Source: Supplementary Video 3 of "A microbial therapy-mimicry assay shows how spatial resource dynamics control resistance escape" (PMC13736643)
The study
The authors grow Saccharomyces cerevisiae colonies on agar from single engineered cells (strain yNA16) and mimic drug therapy with temperature. Unswitched, "sensitive" cells divide at 30 °C (treatment off) but are designed to arrest at 35 °C (treatment on). A random, irreversible recombinase switch makes occasional cells heat-"resistant" and changes their fluorescence from red to green protein.

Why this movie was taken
It shows one example colony given a single 14-h treatment pulse, grown at 30 °C before and after; a companion movie shows continuous treatment. Multichannel fluorescence time-lapse, one panel, false colours: sensitive cells blue, resistant cells yellow. One image every 30 min; clock in hours:minutes, 00:00 to 147:00. Imaging starts about 24 h after seeding. Per the caption, a grey outline indicates the current treatment state; the clock time of pulse onset is not stated. The first frame looks brownish overall, and the text does not explain this. Scale bar 1 mm.

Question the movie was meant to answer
What happens to the colony and to its resistant clones before, during and after a treatment pulse of limited length?

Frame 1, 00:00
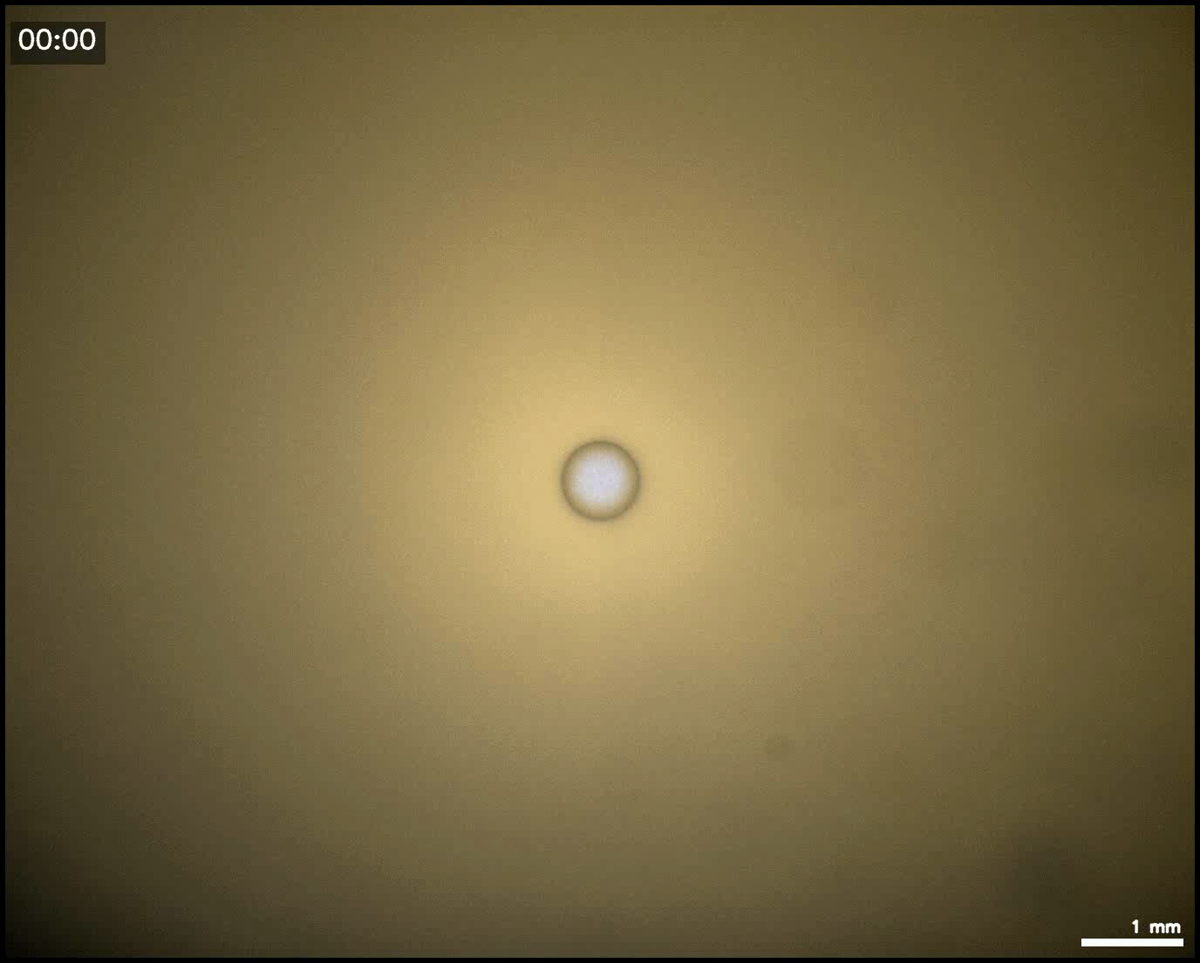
This is a young Saccharomyces cerevisiae colony, a clone descended from one engineered cell. Yeast cells do not swim, so daughters stay beside their mothers. In yeast colonies generally, nutrients entering from the agar mostly feed cells near the rim, which push the edge outward while the crowded interior slows. A cell's fate therefore depends on position as well as genotype: a lineage at the front can expand into a sector, whereas one left behind is easily trapped.

Here, a recombinase occasionally and irreversibly rearranges DNA in a sensitive cell, swapping its fluorescent reporter and letting it and its descendants divide at 35 °C. The 14-h heat pulse should arrest sensitive cells, testing whether resistant clones gain ground and whether sensitive neighbours recover and confine them once it ends.

About a day after seeding, the founder's descendants already form a smooth, circular colony roughly 0.8 mm across, consistent with even growth in all directions on open agar. No treatment outline is evident, so the colony is presumably in its permissive, 30 °C phase. No resistant clone is distinguishable, but the strong background at this time point masks the reporter contrast, so small switched lineages could already be present.

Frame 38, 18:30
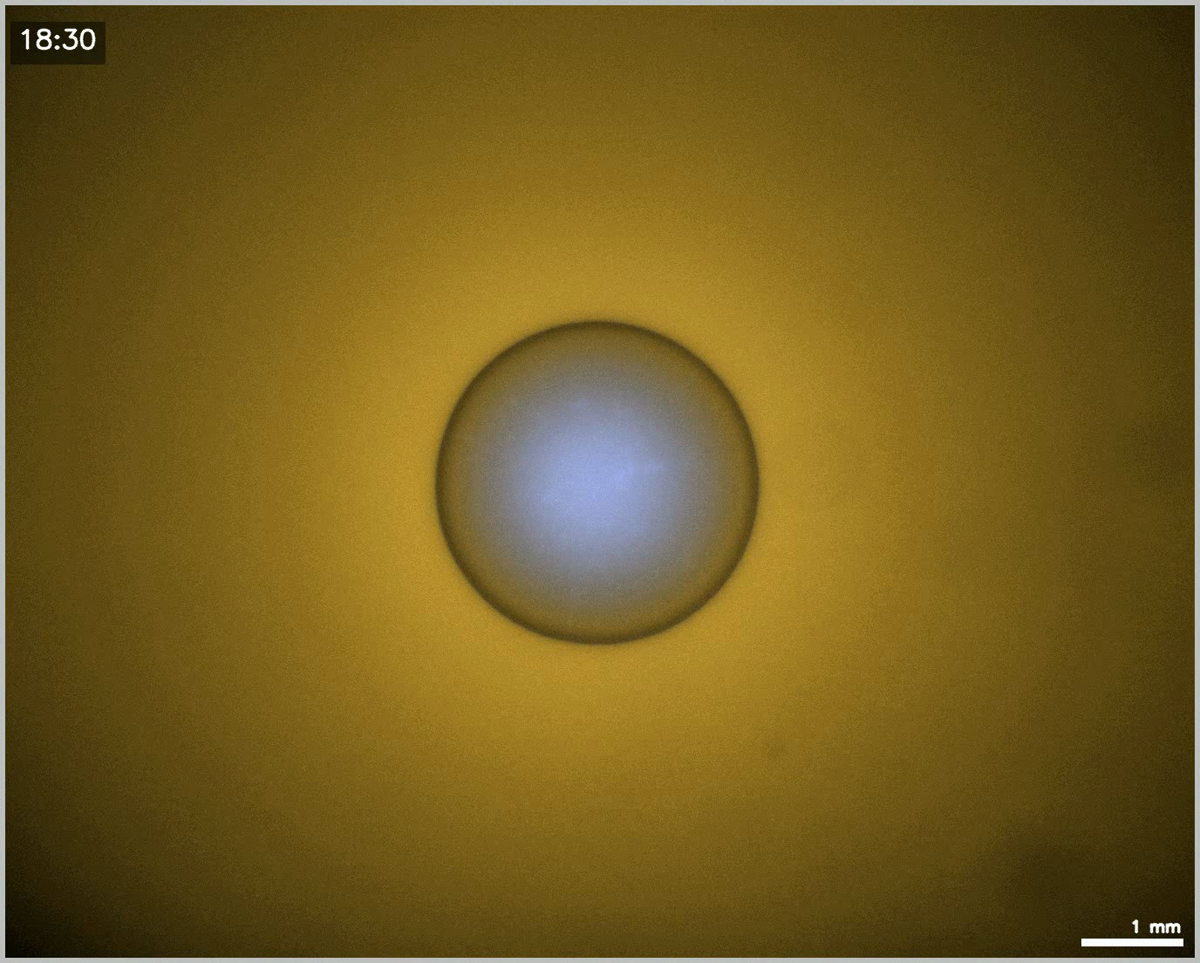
The sensitive population has been expanding freely and has just entered treatment: the grey outline appears between 15:30 and 18:30. The colony quadruples in diameter, from about 0.8 to 3.1 mm, yet its edge advances at a nearly steady 60-70 µm per hour. If all cells were dividing exponentially and spreading outward, that advance would accelerate, so growth near the rim probably drives it, as in other yeast colonies. The edge stays circular, with no lineage visibly outrunning its neighbours.

The sensitive-cell reporter is strongest in the centre and fades toward the rim, probably because the older interior is thicker and its fluorescent protein has had longer to accumulate and mature. No resistant clone stands out, though the high background could still hide small ones.

The front has not clearly slowed by 18:30. Its last interval includes growth before the pulse, and cells may need time to warm and finish ongoing divisions, so arrest cannot yet be judged.

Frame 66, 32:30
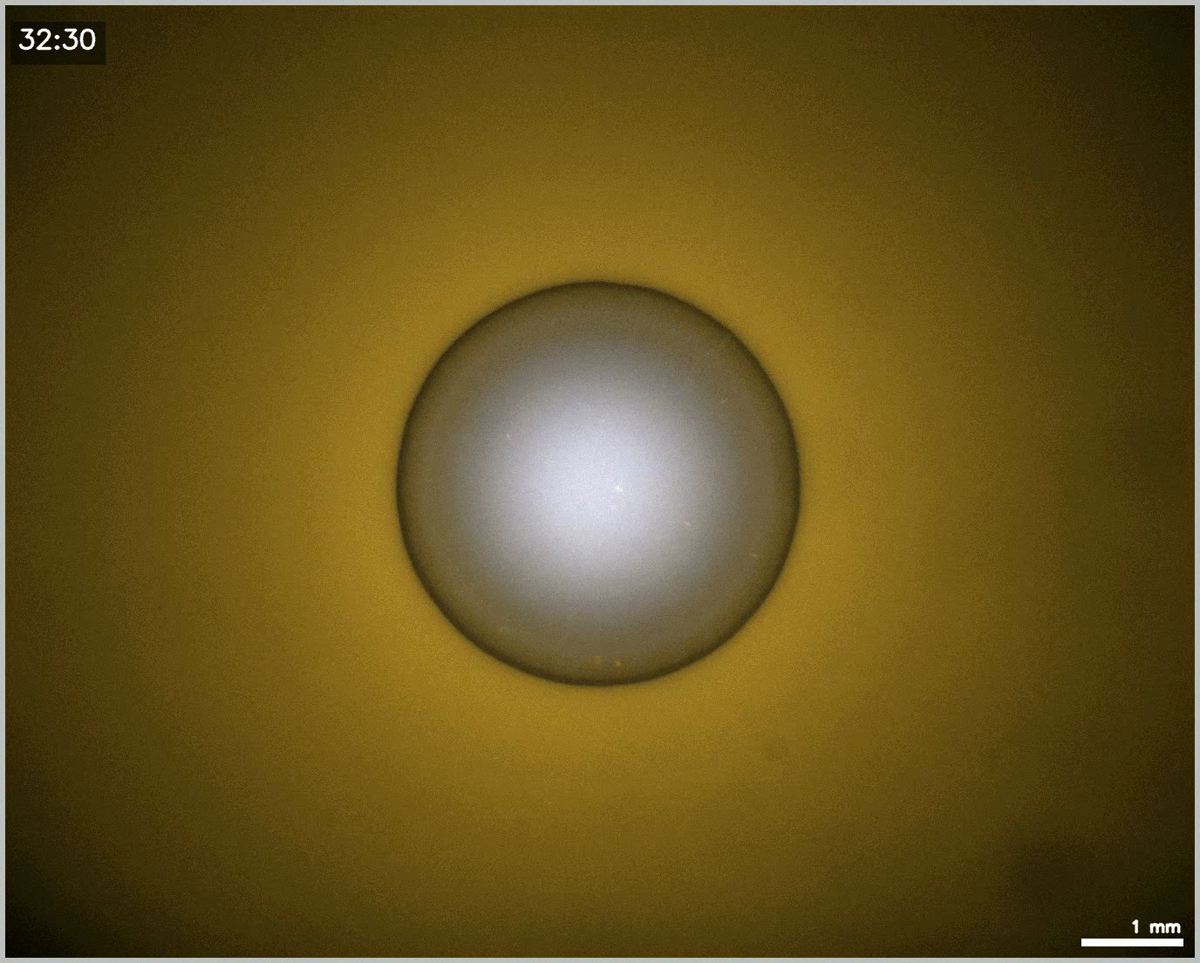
The heat pulse has nearly stopped the sensitive population. The grey outline runs from 18:00 and is still present at 32:30, so this is the end of the 14-h pulse and virtually all the earlier expansion was untreated. Arrest is gradual: the front keeps about 65 µm per hour for the first 3 h, falls to roughly 30 by 23:00-25:30, and barely creeps after 28:00, leaving the colony about 3.9 mm wide. Sensitive cells probably complete divisions already under way, or keep enlarging, before they stop.

Small foci of the resistant reporter now emerge: one near the centre and one about halfway to the rim stand out by about 20:30-22:00, and others follow later, including a pair just behind the rim. They hold their positions, as expected of trapped clones, and are probably dividing while their neighbours cannot, though reporter build-up could also reveal them. None yet bulges the edge.

The interior also brightens smoothly in the resistant channel, more likely autofluorescence or signal bleed-through than widespread switching.

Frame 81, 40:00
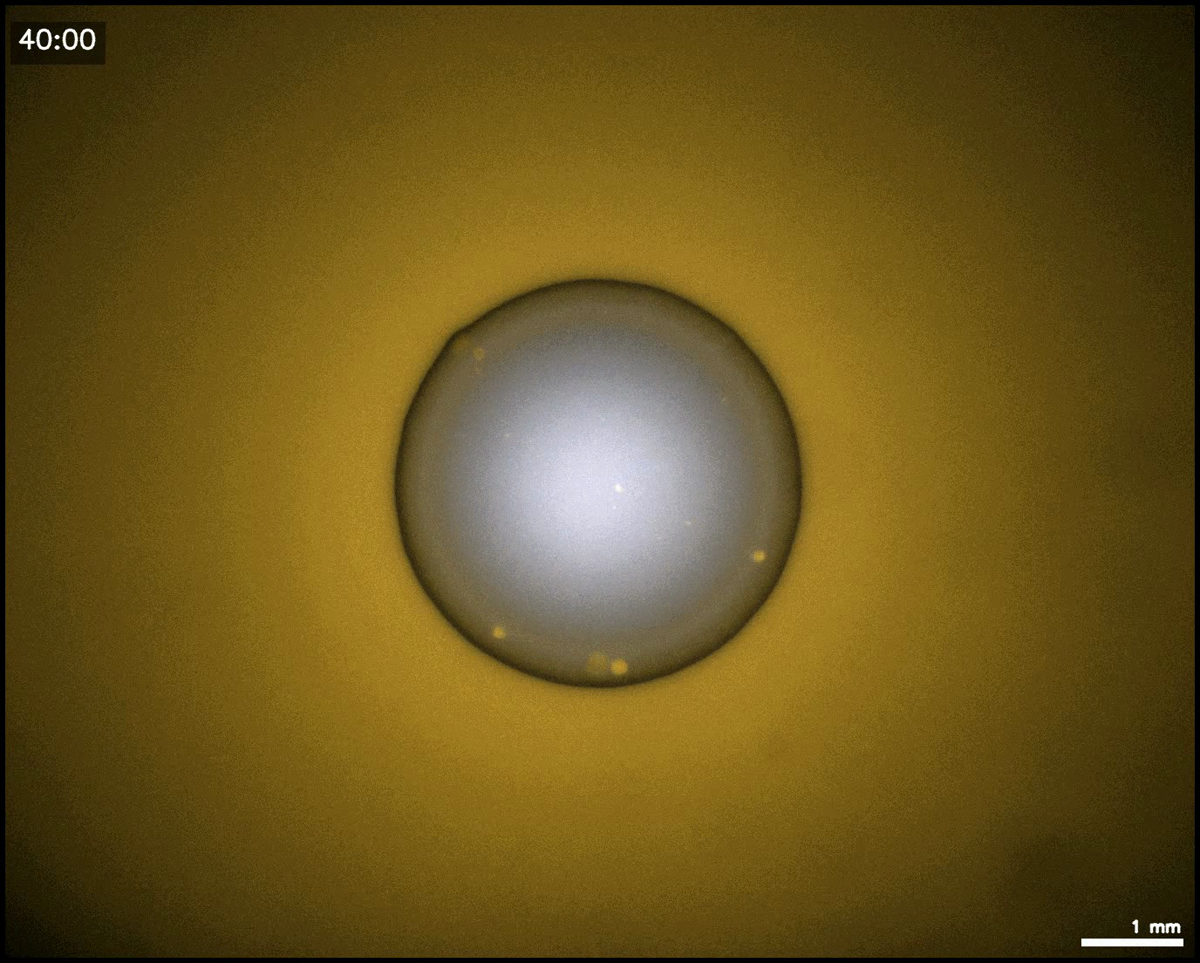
Removing the heat has not promptly restarted the sensitive population, so resistant clones near the rim keep their advantage after treatment. The outline is gone by 34:00, yet by 40:00 the colony has widened only from about 3.9 to 4.0 mm, an advance of just a few µm per hour. Sensitive cells probably need time to clear the effects of the block and re-enter the cycle; lasting loss of viability is also possible.

Meanwhile, the resistant foci behind the rim brighten and enlarge, one of the pair reaching roughly 150 µm across, and shift slightly outward, so calling them all trapped was premature. Another appears near the edge by about 37:30-39:00, beside a small bulge that is the first break in the circular front. This is probably a resistant clone pushing through an almost stationary edge. Foci nearer the centre barely change, consistent with nutrient limitation and crowding: resistance pays mainly where cells can still grow.

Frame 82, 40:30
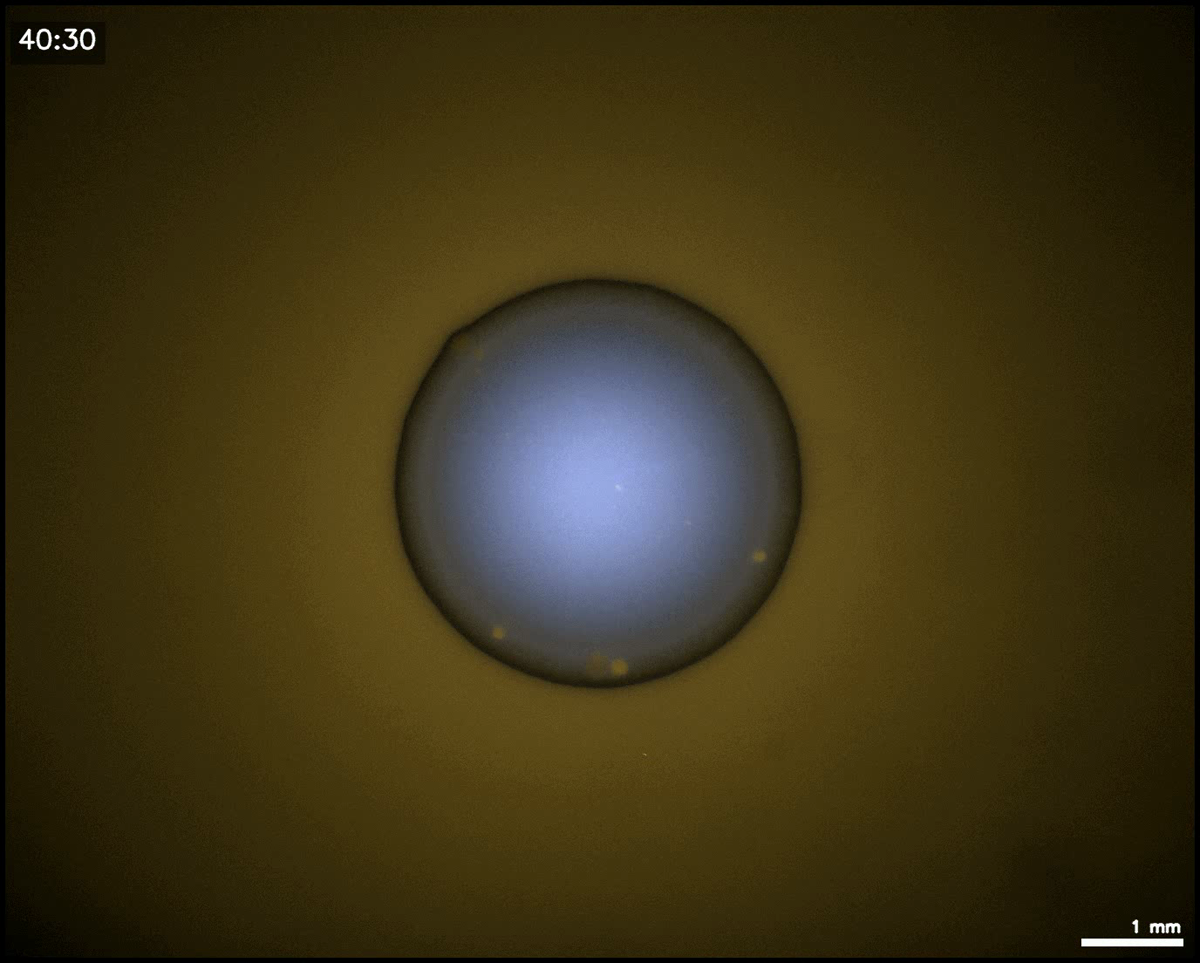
The colony itself has barely changed in this half hour: sensitive cells still show no measurable front recovery more than 7 h after the heat was removed, with the diameter at about 4.0 mm. Thirty minutes is only a fraction of a typical budding-yeast division cycle, so little growth is expected even from dividing clones. The resistant foci behind the rim keep their positions and sizes, and the small bulge persists, perhaps slightly sharper.

The resistant-channel signal drops to roughly half over colony and bare agar alike, so this is a change in imaging or display, not cells losing the reporter; the switch is irreversible.

Because agar, interior and clones all dim together, the step does not show whether the smooth interior signal is background, autofluorescence or true reporter. Clone brightness is also unreliable across this step, so the foci's enlargement and the deformed edge remain the better evidence that resistant cells have been growing.

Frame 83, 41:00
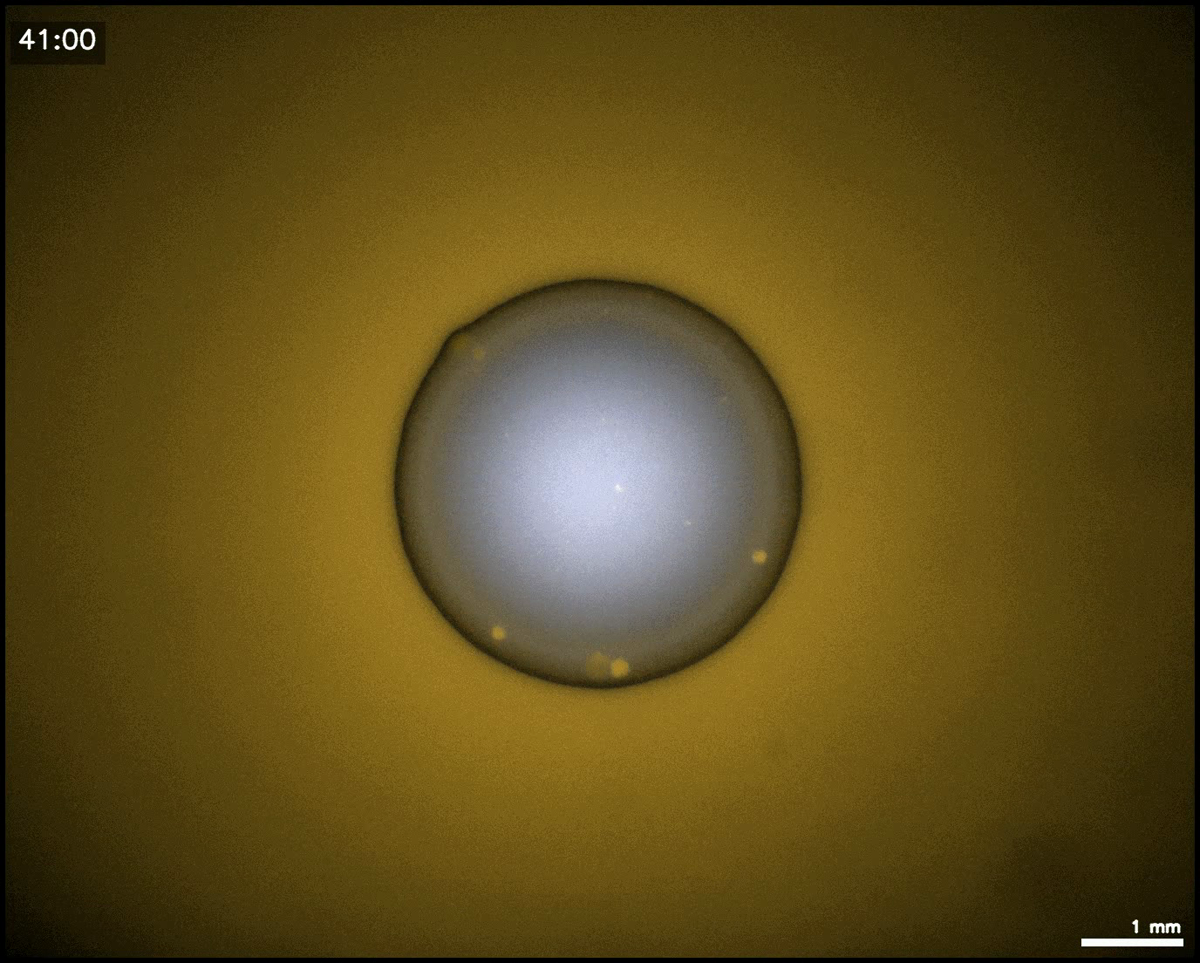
The colony stays essentially stalled: sensitive cells have produced no measurable advance of the front, at about 4.0 mm across, at least 7 h after the heat was removed. The resistant clones near the rim also keep their positions and sizes, as expected over half an hour, when even dividing yeast would complete only part of a cycle.

The resistant-channel signal rebounds over colony and bare agar alike, so it reports imaging or display, not new switching or a burst of reporter synthesis.

The small bulge persists, with faint resistant signal in it and a separate focus just behind it. This modestly supports the idea that resistant cells are deforming the edge. Beside the bright member of the rim pair, its partner remains broader and dimmer, perhaps because its cells form a thinner layer or lie beneath sensitive ones. Interior specks remain tiny; if they are resistant clones, the switch alone has not let them expand there.

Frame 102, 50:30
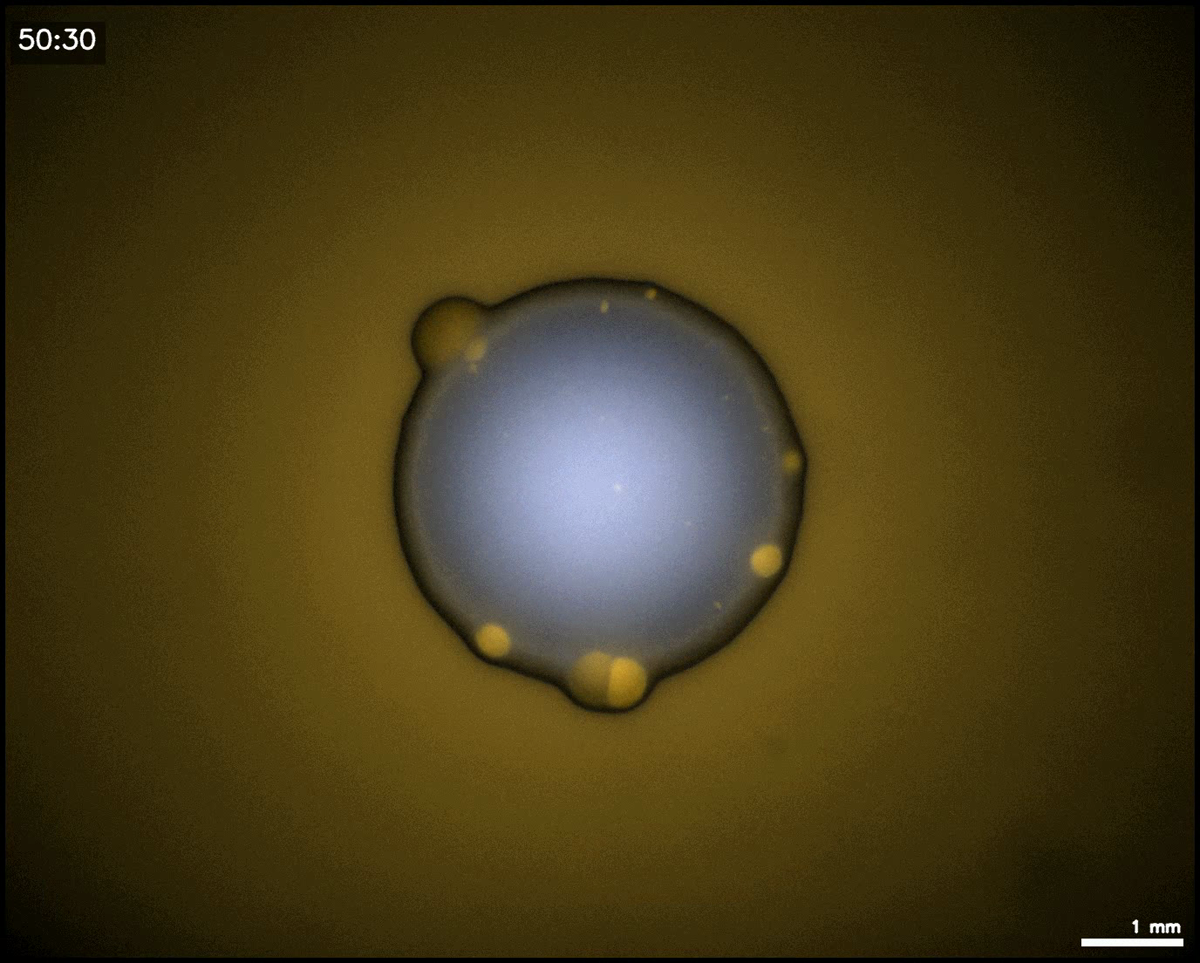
Resistant clones near the rim are now breaking out through a sensitive population that still has not recovered, about 17-18 h after heat removal. Away from the clones the edge has barely moved, so lasting damage or death of many sensitive cells looks likelier than a brief cell-cycle delay; their persisting reporter does not prove viability.

The small bulge grows into a rounded lobe 0.7-0.8 mm across. Its tip averages a little under 40 µm per hour and exceeds 40 by the end, still well short of the pre-treatment 60-70. With fresh agar ahead and stalled neighbours beside it, the clone fans out, leaving the focus behind it enclosed. The pair begins pushing the edge out around 44:00, adding about 0.25 mm. Its members now abut along a sharp, straight border, as expected of non-mixing clones growing at similar rates. Their persistent brightness difference suggests an inherited reporter difference, weakening my thin-layer explanation.

Two other rim foci roughly double in width and new ones appear at the edge, while interior specks stay tiny: position still decides which clones escape.

